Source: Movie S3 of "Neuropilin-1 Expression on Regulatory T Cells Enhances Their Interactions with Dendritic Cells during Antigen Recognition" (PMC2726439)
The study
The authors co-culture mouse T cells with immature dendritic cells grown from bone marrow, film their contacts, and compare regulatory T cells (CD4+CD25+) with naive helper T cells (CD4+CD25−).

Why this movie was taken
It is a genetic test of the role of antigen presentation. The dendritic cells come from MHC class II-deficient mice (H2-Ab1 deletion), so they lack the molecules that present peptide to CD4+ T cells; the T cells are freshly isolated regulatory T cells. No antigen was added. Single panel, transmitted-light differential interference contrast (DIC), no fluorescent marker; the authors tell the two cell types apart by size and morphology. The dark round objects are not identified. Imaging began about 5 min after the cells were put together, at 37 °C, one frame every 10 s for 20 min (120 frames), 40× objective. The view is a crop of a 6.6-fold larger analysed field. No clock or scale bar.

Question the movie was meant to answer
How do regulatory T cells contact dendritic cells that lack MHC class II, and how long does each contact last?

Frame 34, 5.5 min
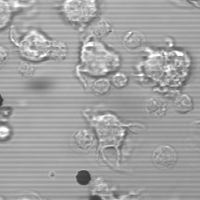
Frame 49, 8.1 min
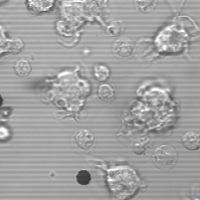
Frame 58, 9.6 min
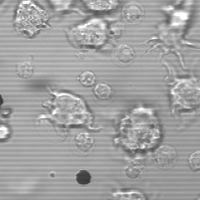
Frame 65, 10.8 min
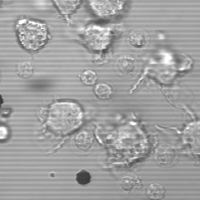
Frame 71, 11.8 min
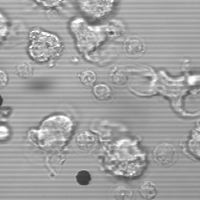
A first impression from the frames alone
The released T cells behave as a fixed-spacing doublet: one swings round the other while their separation hardly changes. Seen: judged by eye on the sheets, the two cells stay roughly one and a quarter cell diameters apart, centre to centre, in almost every panel from about 5 to 16 min. During this time the bright cell goes from one side of its partner (5.0 min), over the top (7.4-8.6 min), to the opposite side (13.6 min), and the pair jumps sideways together at 14.8 min. The notes left open chance pairing or shared substrate anchoring. Two independently anchored cells should not swing at constant spacing, so a physical link is likelier (inference). Candidate links are LFA-1/ICAM-1, CTLA-4 with CD80/CD86 on T cells, a thin tether not resolved by DIC, or antibody or label left from cell isolation. If T cells pair stably while their dendritic-cell contact releases, T-T adhesion could explain why two cells were carried together when only one was bound to the dendritic cell. Identity across the 13.1-13.6 min rotation is probable, not certain.

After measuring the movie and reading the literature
Two T cells stay together while turning
In one film, two small cells, probably regulatory T cells, stayed side by side while turning round one another at nearly constant spacing beside dendritic cells; a weak sticky contact is slightly the likeliest reason, but other touching pairs came apart and plain pushing is not excluded.

The deciding tests could not be run: no labelled Tregs alone, no antibody-free isolation, and neighbouring cells in this movie could not be tracked as a control. The claim is therefore about one pair.

Two small round cells, taken as regulatory T cells by size alone, lie side by side beneath a dendritic cell lacking MHC class II and later lie free in the field. The first reader saw a doublet of fixed spacing, one cell swinging round the other. Tracking agrees for frames 45-97: centres stay 19.1±1.2 px apart while their axis ranges over 130 degrees. Before that, against the dendritic cell, spacing is less constant (17.2±1.7 px). Pairing is visible almost from the start and probably lasts to the end, but early and late identities are less secure and late spacing is looser.

One correction: the cells are not held apart. Their outlines almost meet, so constant spacing is what two abutting round cells show while in contact; no tether need be proposed.

Motion is in bursts. The pair rests for three minutes, frames 53-71, and turns most when a dendritic cell is beside it. At frames 88-89 a dendritic lamella arrives and both cells move 10 px together, with spacing changed by 0.2 px. Separate anchoring to glass cannot explain this; sweeping of two unattached cells by one dendritic cell could. Pushing sets a minimum spacing but no maximum, so weak adhesion is preferred, narrowly and by inference.

Other pairs argue for caution. Of seven followable neighbouring pairs in three movies, four kept their spacing and three came apart; of the four that turned by 80 degrees or more, two kept it. One S4 Treg pair stayed together under anti-ICAM-1 while another S4 pair, sharing one of its cells, parted. Among naive cells in S1 two pairs parted and two stayed, nearly motionless. Pairs were picked by eye, so no difference between cell types and no molecule can be inferred.

The source paper counts T cell-dendritic cell contacts only, in the passages, Fig. 1 and supplement text read; Figs 2-7 were not opened as images. Its Methods offer an ordinary candidate, since CD25+ cells were purified with anti-CD25, though one CD25+ pair parted. It also says fresh Tregs rarely move and dendritic extensions grab T cells, which fits passive transport. Homotypic T cell clustering is known for activated CD8+ cells (PMC6143661). What remains new is a description of one pair. The observation is real; the physical link is unproven and the interest modest.

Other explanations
(1) Steric packing and common pushing by DCs, no adhesion: about 35%. For: swings at 43-53 and 79-83 occur beside a DC and transport at 88-97 under a sweeping lamella; 3 of 7 neighbouring pairs parted; two S1 pairs kept spacing merely by staying still. Against: pushing sets a floor, not a ceiling, and this pair did not open over 53 frames.
(2) Residual isolation reagent crosslinking the cells: about 8%. For: CD4+CD25+ cells were positively purified with anti-CD25, CD25- cells by depletion; two CD25- pairs parted. Against: a CD25+ pair (S4 8-10) parted too and two CD25- pairs stayed; never tested.
(3) A specific LFA-1/ICAM-1, CTLA-4 with CD80/86 or Nrp-1 contact: about 4%; nothing in the movie identifies a molecule.
(4) Identity swap or chance: about 3% for 45-97, higher before 31 and after 97.
Independent anchoring on glass can account for frames 53-71 but not for turning and transport.

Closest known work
Nearest opened: PMC6143661 (passages): activated CD8+ T cells form LFA-1/ICAM-1 dependent homotypic clusters; clustering is called a hallmark of activation. Same: T cell-T cell adhesion. Different: activated CD8+, multicell clusters in tumours and over 24-48 h in culture. Left as new: only a minutes-long description of one pair of fresh, probable CD25+ cells with no added antigen, beside MHC class II-deficient DCs.
PMC2726439 (source, opened in passages): same movie, Treg-DC contacts.
PMC7820758 (abstract only): CD80/CD86 on human T cells.
PMC6682365 (abstract only): ICAM-1 in naive CD4 T cell-DC contacts.
Six searches found no tracked Treg doublet.

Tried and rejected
A first energy-based tracker gave 19.3±2.6 px for 31-97 and was replaced. The nub test of rigid rotation was too noisy except around 70-72. S4 tracks 0-1 and 12-13 were partly lost and are not used; S4 13-14 (18.0±1.7 px) covers only 20 frames; S4 2-4 starts apart and approaches. Neighbour cells in the main movie could not be tracked reliably, so the same-field control is missing. Stage drift at 88-89 is rejected: the fixed cell below does not shift.

